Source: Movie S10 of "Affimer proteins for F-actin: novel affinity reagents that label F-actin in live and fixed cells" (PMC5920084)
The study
The authors took Affimers (small, non-antibody binding proteins of about 100 amino acids) from a phage library screened against F-actin, and test them as possible actin probes in vitro, in live cells and in fixed cells, next to the existing probes Lifeact and F-tractin.

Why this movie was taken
It is one of five example FRAP (fluorescence recovery after photobleaching) recordings, one per probe. A live COS-7 cell at 37 °C expresses Affimer 24 fused to eGFP; the single grey channel is eGFP-Affimer 24 fluorescence. The thin rectangle marks the area bleached with full-power 488 nm laser light; imaging is then at low laser power. Zeiss LSM 880 confocal with Airyscan. The printed clock (min:s) runs from 0 to 2:35.358 over 79 frames, on average about 2 s apart. Scale bar (top right) 2 µm. The probe is identified from the supplementary movie list; it is not labelled in the frames. The frame at which bleaching occurs is not stated.

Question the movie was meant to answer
After bleaching, does eGFP-Affimer 24 fluorescence in the rectangle change over time, and if so how fast and how completely?

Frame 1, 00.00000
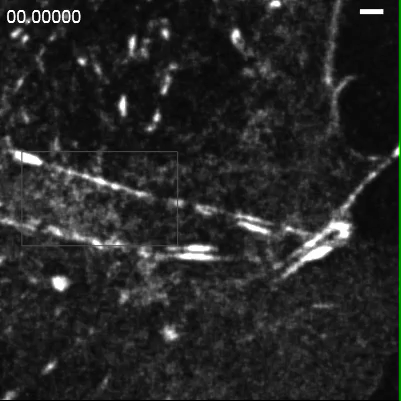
This COS-7 cell carries actin filaments bundled into stress fibres, a fine cortical meshwork beneath the membrane, and a cytoplasmic pool of eGFP-Affimer 24. The Affimer, a small protein, should bind F-actin reversibly, so fibre brightness reports both how much actin is there and how much of it is occupied by probe. Stress fibres are normally contractile bundles, crosslinked by proteins such as α-actinin and pulled by myosin II, and their own actin generally turns over within minutes.

Bleaching will destroy eGFP fluorescence in the rectangle without, ideally, removing Affimer or actin. Any return of signal must then come from unbleached Affimer diffusing in and replacing bleached molecules as they unbind, or from filaments being renewed or moved; fast recovery would favour exchange of the probe.

The cell appears to be still unbleached: two stress fibres cross the rectangle with bright, beaded labelling, and the haze between them matches or exceeds that outside. Beading may reflect sarcomere-like organisation or uneven probe access. Outside, the fibres run on toward a corner of the cell where thick bundles meet the curved edge, probably a tension-bearing anchorage. Scattered short bright patches are probably small actin bundles at adhesions or actin-rich puncta. These unbleached structures provide a reference for later loss or movement.

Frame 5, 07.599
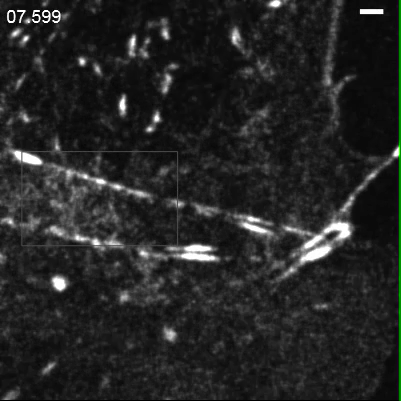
The cell is still in its pre-bleach steady state. Both stress fibres in the rectangle keep most of their labelling and the meshwork between them remains as bright as its surroundings, so no laser-induced loss is visible after 7.6 s. Affimer 24 may already be exchanging rapidly on these filaments, but balanced binding and unbinding leave brightness unchanged, which is why the bleach is needed to expose turnover.

The lower fibre becomes fainter and patchier where it enters the rectangle on the side away from the cell corner, and dims a little just outside it too. That segment may be thinning or drifting slightly out of focus; targeted bleaching would have dimmed the whole rectangle and stopped at its boundary. The short bundles between the rectangle and the corner flicker in outline by up to about 0.2 µm from one frame to the next without a steady direction, so they show no clear pull toward the anchorage. The fine meshwork changes pattern from frame to frame, but cortical remodelling cannot be separated from noise here.

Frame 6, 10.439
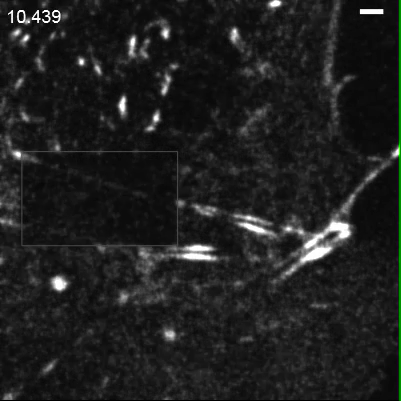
Affimer 24 in the rectangle has now been bleached: both stress fibres and the meshwork between them lose almost all their fluorescence between 7.6 and 10.4 s, while the bundles toward the cell corner and the puncta outside stay bright. This abrupt, straight-edged loss points to destroyed eGFP rather than dismantled actin. A faint trace of the upper fibre persists along its old path, so at least that filament bundle is still in place, carrying either surviving fluorophores or the first unbleached Affimer to rebind.

The dense bundle at the rectangle's far corner from the cell edge dims even outside the boundary, probably through stray bleaching at the beam's edge, although probe exchange during the bleach could contribute.

A freely diffusing protein this small should refill the region within about a second or so. The haze is still nearly absent, suggesting that most of it was actin-bound probe, or that this frame closely follows the bleach. Recovery is measured from here.

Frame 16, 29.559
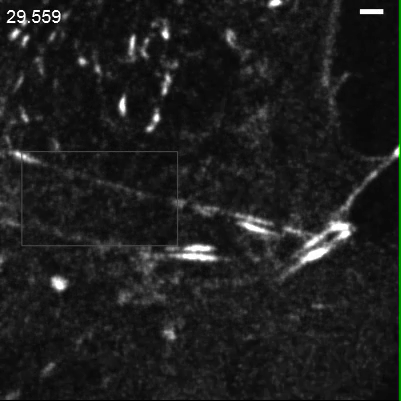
Unbleached Affimer 24 is returning to actin that never left. Both stress fibres reappear along their old paths: the faint upper trace brightens from the first seconds and is nearly continuous by the end of the interval, and the lower fibre regains a similar share of its signal as a broader, patchier line. The meshwork between them returns at about the same pace, somewhat faster in its dimmer part toward the cell corner. After 19 s the fibres have regained only about an eighth of what they lost, or about a fifth once the modest dimming of unbleached actin is allowed for.

Along the fibres the signal rises without a bright front advancing from the boundaries, and the neighbouring bundles stay almost fixed. This argues against filaments sliding in and favours cytoplasmic Affimer binding as bleached copies unbind. Free diffusion across this area should take about a second or so, so unbinding probably sets the slower pace. Actin renewal within the fibres could contribute.

The dense bundle at the rectangle's far corner, most of which lay inside the bleach, recovers about twice as fast, brightening first next to its unbleached end. Exchange at its partly bleached edge could explain this, but here probe or actin spreading along the bundle cannot be excluded.

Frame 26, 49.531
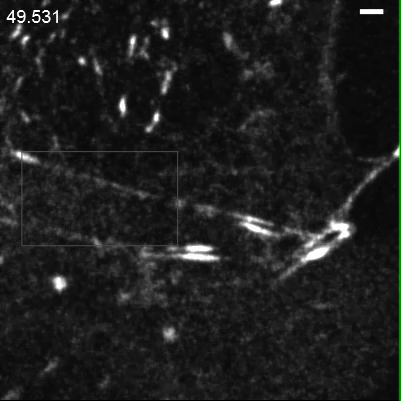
Affimer 24 keeps exchanging on the bleached actin, but slowly. By 39 s after the first bleached frame, both stress fibres are slightly brighter and more continuous than 20 s earlier, with about a fifth of their lost brightness back, or roughly a third relative to unbleached actin nearby. The dense meshwork between them has gained by a similar proportion: it now looks like the meshwork outside only because it began about twice as bright. Its dimmer stretch toward the cell corner is further ahead, perhaps because more of the signal there is cytoplasmic or weakly bound probe. On fibres and dense mesh, recovery is probably held back by bleached copies that must first unbind and by probe that rebinds repeatedly within densely labelled actin; slow renewal of filaments could limit part of the return.

The fibres still recover in place, and the bundles toward the cell corner barely move, so the scaffold appears stable. The thick bundles there stay bright, but thinner fibres and haze outside the rectangle are now about a quarter to a third dimmer than before the bleach. Imaging-induced bleaching, loss of probe from the shared pool or a focal change could all contribute. Separately, the small spike on the cell's free edge shortens by about 0.4 µm as it fades, so it is probably retracting.

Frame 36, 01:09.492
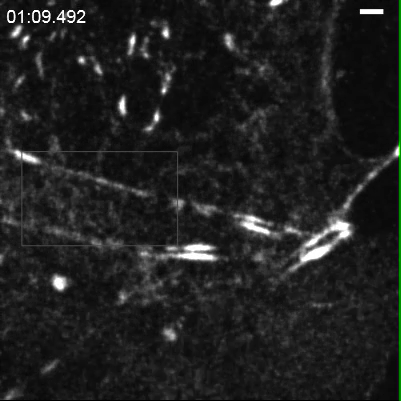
Affimer 24 is still accumulating on the bleached actin, so exchange has not reached a plateau 59 s after the first bleached frame. The upper fibre becomes a sharper, steadier line, and the lower one gains equally, forming a recognisable trace across much of the rectangle. The dense haze between them rises in the same proportion: each has now regained a little over a third of its lost brightness. Bundled and meshwork actin are therefore refilling together, which suggests that similar binding and unbinding of Affimer governs both, rather than a fast mesh and a slow bundle.

Unbleached fibres and haze outside the rectangle also begin to brighten slightly, so a small part of this gain is not exchange; perhaps the focal plane is shifting toward these structures.

The fibres stay on their paths, so bulk sliding is still an unlikely source of signal. At the cell corner, the two arms of the anchoring bundle become more distinct, with the upper arm brightening, perhaps through local actin rearrangement or the same focal change. It lies outside the bleach and is not part of the recovery.

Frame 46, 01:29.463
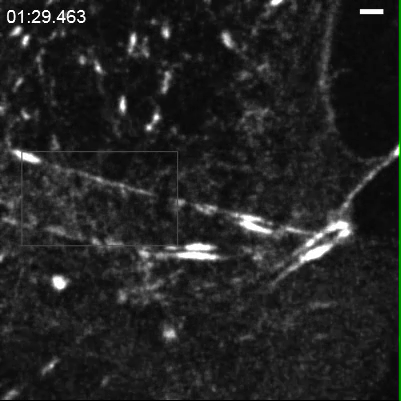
Affimer 24 signal on the bleached actin keeps rising, but little of this gain can be credited to exchange. By 79 s after the first bleached frame both stress fibres and the haze between them are brighter, with about half of the lost fluorescence back. Unbleached fibres and haze just outside brighten by a fifth or so over the same interval, however, so recovery relative to them is nearly level. A focal plane moving onto these structures would lift both; more probe binding across the region is also possible. Both bleached fibres remain dimmer than before the bleach, which suggests that some sites still hold bleached Affimer that exchanges slowly or waits for filament renewal.

The dim gap in the upper fibre near the boundary facing the cell corner was there before the bleach, so it is not a failure of recovery. It probably marks a stretch with little actin or few accessible sites.

Outside the bleach, the spike on the free edge has all but gone, and the membrane there has drawn back into a smooth curve, consistent with local retraction. The anchoring bundle's tail becomes traceable slightly deeper into the cell, possibly through actin being added or bundled there, or through the focal shift.

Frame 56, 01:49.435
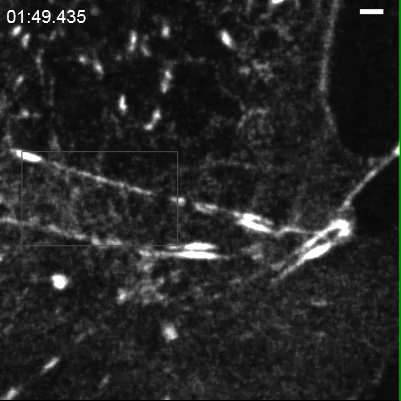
Affimer 24 fluorescence on the bleached stress fibres rises further, reaching about 60% of the lost signal 99 s after the first bleached frame. The upper fibre looks more beaded, the lower one joins into a nearly continuous line, and the haze between them brightens in step. Much of this is shared with actin that was never bleached: the lower fibre also brightens just outside the rectangle, as do the meshwork around it and the upper fibre's outer stretch. Relative to these, the bleached fibres gain only slightly and stand at roughly half of their pre-bleach labelling. Slow exchange therefore probably continues on top of better focus or added actin.

The fibres, bundles and puncta all shift together by about 0.1 µm, which is movement of the whole cell or its support rather than sliding of one fibre. The upper fibre's gap keeps its position relative to its beads, so labelled filaments have not visibly slid across it.

Outside the bleach, the anchoring bundle's tail holds its length with some flicker and brightens slightly overall. Nearby cortical haze resolves into a small arc, probably local meshwork remodelling.

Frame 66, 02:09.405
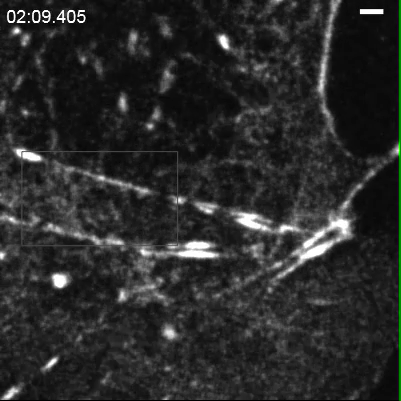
Affimer 24 on the bleached actin probably gains little by exchange, although the signal still climbs. At 119 s after the first bleached frame both stress fibres and the haze between them are brighter again, with about 70–80% of the lost fluorescence back. Unbleached meshwork and fibre just outside the rectangle rise by a similar factor and now exceed their own pre-bleach brightness, so relative recovery stays at about half to two thirds. The upper fibre's gap stays in place. The remaining deficit probably reflects bleached Affimer on slowly exchanging sites or slowly renewing actin.

Outside the rectangle, many of the short actin patches above it dim and blur together late in the interval, while the cell's curved free edge brightens. Such opposite changes suggest a small focal shift or local movement of the cell's height more than coordinated actin disassembly, so the absolute gain in the rectangle is weak evidence for exchange.

The anchoring bundle's tail strengthens and reaches deeper into the cell than before, as a thin, faint strand. Actin may be joining or aligning with this bundle, but the probable focal change leaves that uncertain.

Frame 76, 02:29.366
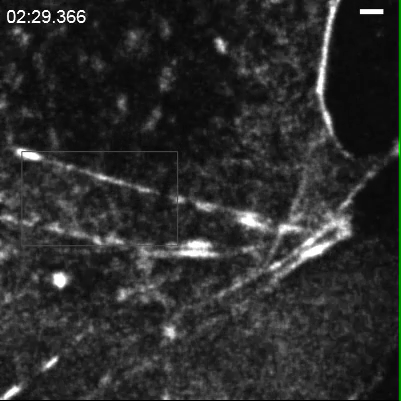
Affimer 24 shows no clear further gain on the bleached stress fibres 139 s after the first bleached frame. The upper fibre is barely changed apart from looking slightly smoother, its gap stays in place, and the lower fibre is a little fainter and patchier. Recovery therefore appears incomplete on this timescale. Several unbleached bundles toward the cell corner dim slightly too, but they and the haze outside remain brighter than before the bleach, so absolute brightness in the rectangle still overstates how completely Affimer has been replaced.

Outside the bleach, a thin actin strand becomes progressively clearer over about 15 s. It runs from the concave free edge, across the inner end of the upper fibre's corner segment, to the anchoring bundle. A faint trace was already present, so actin is probably aligning or bundling along an existing path, perhaps under tension between the edge and the anchorage. The anchoring bundle's tail also strengthens and reaches deeper into the cell. However, the free edge sharpens while the short patches above the rectangle blur further, so a focal shift could reveal the same structures without new assembly.

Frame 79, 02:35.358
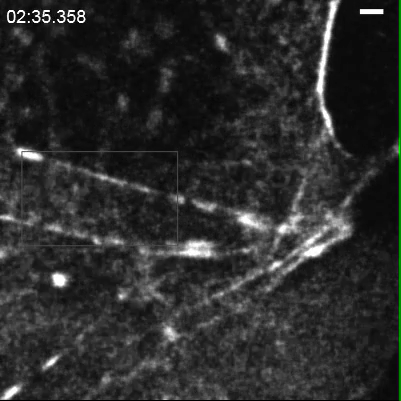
Affimer 24 ends the recording only partly replaced on stable actin. At 145 s after the first bleached frame both stress fibres hold their paths, but they and the haze between them dim by about a tenth in the last few seconds, probably through the continuing focal change, since several unbleached structures fade as well. Over the whole movie the bleached fibres brightened gradually for about two minutes. Allowing for unbleached actin, which first dimmed and then brightened, most of the true exchange fell in the first minute or so and then levelled at roughly half to two thirds. Many Affimer sites therefore exchange, leaving a slow or immobile remainder whose size the focal drift makes uncertain. The upper fibre's gap persists, still without clear inward sliding.

Outside the bleach, a thin strand roughly parallel to the anchoring bundle's tail becomes clearer toward a nearby punctum, probably actin bundling or coming into focus. The strand from the free edge sharpens above the upper fibre's end but changes little below it. The free edge where the spike once stood now lies about 1 µm further in than at the start, so this margin has retracted.

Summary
This COS-7 cell holds stress fibres anchored near a corner of its edge, with a finer actin meshwork around them. eGFP-Affimer 24 labels both and probably binds reversibly, so cytoplasmic probe can replace bleached probe on filaments that stay in place. The cell held steady until 7.6 s. By 10.4 s the laser had removed most fluorescence from two stress fibres and the meshwork between them.

Both fibres and the dense meshwork then recovered together: about an eighth of the lost signal was back by 29.6 s, a fifth by 50 s, a third by 1:09 and 70–80% by 2:09, before a slight fall. Unbleached actin nearby first dimmed by a quarter or more, then from about 1:00 brightened past its starting level, so part of the later rise is not exchange. The fibres recovered along their original paths without a visible inward-moving front, which favours probe exchange over sliding. Only the dense bundle straddling the rectangle's boundary brightened first at its unbleached end. Actin renewal could contribute: in other cells stress-fibre actin turns over with a time constant of about 5 minutes (PMC9639824), slower than the main return here but not negligible over 145 s. From about 2:00, structures outside the bleach changed markedly, through actin rearrangement, a focal shift or both.

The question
Fluorescence in the rectangle does recover, and the movie shows this clearly; it answers how fast and how completely only approximately. The first bleached frame (10.4 s), 29.6 s and 1:09 show the return. Measured against unbleached fibre, meshwork and bundles outside, it reaches half its final level about 30–50 s after the first bleached frame (about 60 s without that correction), slows after about a minute, and levels at roughly half to two thirds of the pre-bleach labelling. A slowly exchanging fraction is therefore plausible, but imaging bleaching, focal drift and clipped brightness in the thickest bundles make that figure rough. In the paper's Lifeact example the rectangle is nearly as bright as its surroundings again within the first few frames after bleaching, which is what rapid exchange looks like; one cell each still cannot rank the probes.

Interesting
1. The upper fibre's beads and gap reappear close to where they were at 0 s, so the gap predates the bleach and is not a failure of recovery. It suggests a stable pattern of binding sites or actin density (fairly confident; the cause is uncertain). Two-colour imaging with labelled actin and α-actinin or myosin II would test it.

2. Late in the movie, thin strands become traceable from the anchoring corner into the cell and from the free edge toward it, while the edge itself, after losing a small spike, retracts by about 1 µm. The strands could be bundles forming under tension, but the short patches blur as the edge sharpens, so focus is a strong alternative (low confidence). Z-stacks over time, with and without myosin inhibition, would separate these.

3. Two pairs of parallel short bundles between the rectangle and the corner become hard to tell apart by 2:35. In the pair nearer the rectangle the two bundles keep nearly the same spacing and a dip between them, so blurring with focus is more likely than coalescence (moderate confidence). Z-stacks with labelled actin and an adhesion marker would help, and unbleached controls would test for light damage.

